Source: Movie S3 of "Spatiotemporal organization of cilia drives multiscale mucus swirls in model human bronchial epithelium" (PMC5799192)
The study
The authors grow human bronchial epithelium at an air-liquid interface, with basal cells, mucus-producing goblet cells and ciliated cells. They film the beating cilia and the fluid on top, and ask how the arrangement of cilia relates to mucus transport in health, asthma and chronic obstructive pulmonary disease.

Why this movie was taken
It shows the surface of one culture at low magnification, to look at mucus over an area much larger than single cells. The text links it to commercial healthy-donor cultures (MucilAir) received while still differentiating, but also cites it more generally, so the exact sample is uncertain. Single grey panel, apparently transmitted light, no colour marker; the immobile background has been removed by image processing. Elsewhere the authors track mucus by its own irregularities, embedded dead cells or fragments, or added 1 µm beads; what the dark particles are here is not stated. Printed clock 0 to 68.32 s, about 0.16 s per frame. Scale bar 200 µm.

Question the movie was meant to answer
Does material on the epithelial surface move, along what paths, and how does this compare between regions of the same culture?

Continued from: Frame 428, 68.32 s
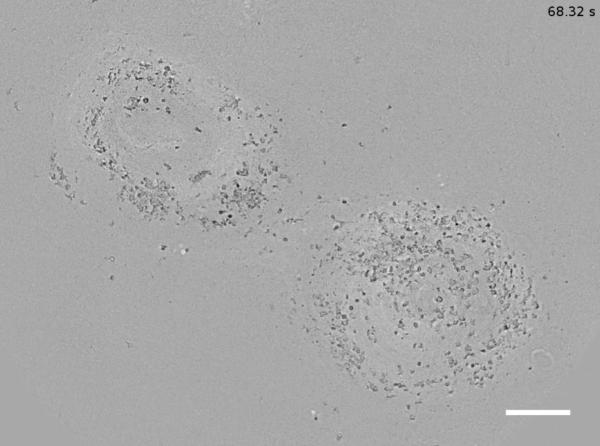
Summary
This human bronchial epithelium moves its surface material in two neighbouring clockwise swirls, probably because ciliated cells share beat directions that turn gradually around each centre; in such cultures swirling mucus lies over circularly ordered cilia (PMC7242329). Cilia were not resolved here. At 0 s, mucus with probable dead cells lies in two patches about 600-800 µm across, and rotation is clear by 4 s. The upper-left swirl turns in roughly 100-120 s, faster on its left and top than on its right. The lower-right swirl takes about 140-160 s, around an almost still hub. Outside both patches, isolated particles travel faster, mostly at 20-35 µm/s, in an outer stream that embraces both swirls. Between the swirls, opposing flows leave a slow corridor, where some cells creep at 2-5 µm/s. From 19 to 68 s, a clump leaves this corridor, speeds from about 7 to over 20 µm/s, is drawn from about 125 to 175 µm long by 46 s, and bends round the upper-left swirl. Speeds at fixed places show no general decline, favouring active ciliary drive over leftover flow.

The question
The movie answers partly. Material clearly moves along curved clockwise paths, and regions differ: slow hubs, crowded patches at roughly 5-20 µm/s, a near-still corridor and a faster outer stream. Comparing 0, 19.20 and 38.40 s shows both rotations; 19.20, 38.40, 52.80 and 68.32 s show the corridor clump joining the upper-left circulation. The outer link was followed on single particles in both directions: one starts beyond the upper-left swirl's right rim at 0 s and reaches the lower-right swirl's lower-right flank by 68 s, and another goes from below the lower-right swirl to the upper-left swirl's far left side between about 21 and 54 s. No particle completed a circuit of either or both. The film does not show ciliary direction, density or beat frequency, so it cannot explain these differences. With one field of uncertain origin, it also says nothing about health versus disease.

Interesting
The lower-right patch's most crowded sector travels clockwise with the flow, from the bottom at 0 s to the top by about 51 s and on to the upper right by 68 s. In the upper-left swirl, material instead bunches on the right and lower-right side. That sector ran slowly, at about 8-11 µm/s, from the first seconds, before the cluster arrived, so slowing probably causes the crowding more than crowding causes the slowing. I am fairly confident of the order. Imaging ciliary beating under this sector would show whether push is weak or only opposed by the neighbouring swirl.

Particles outside each patch outrun its rim, so outlying cilia probably push while loaded mucus drags, or patch cilia push less. The speed difference is clear, its cause uncertain. Adding beads before and just after removing mucus would help; it should be done soon, because washed cultures of this kind can lose coordinated beat direction within three days (PMC7242329).

Below the upper-left swirl, one dark cell moves in steps. It slides about 40 µm until 5 s, holds until about 37 s, then shifts about 20, 20 and 35 µm near 37-40, 51-54 and 58-61 s, holding in between. The later two shifts coincide with the clump or small fragments passing. Sticky mucus or a short tether that yields and catches again would do this. The steps are clear, the cause a guess. High-magnification filming with mucin labelling, then gentle mucolytic treatment, would test it.

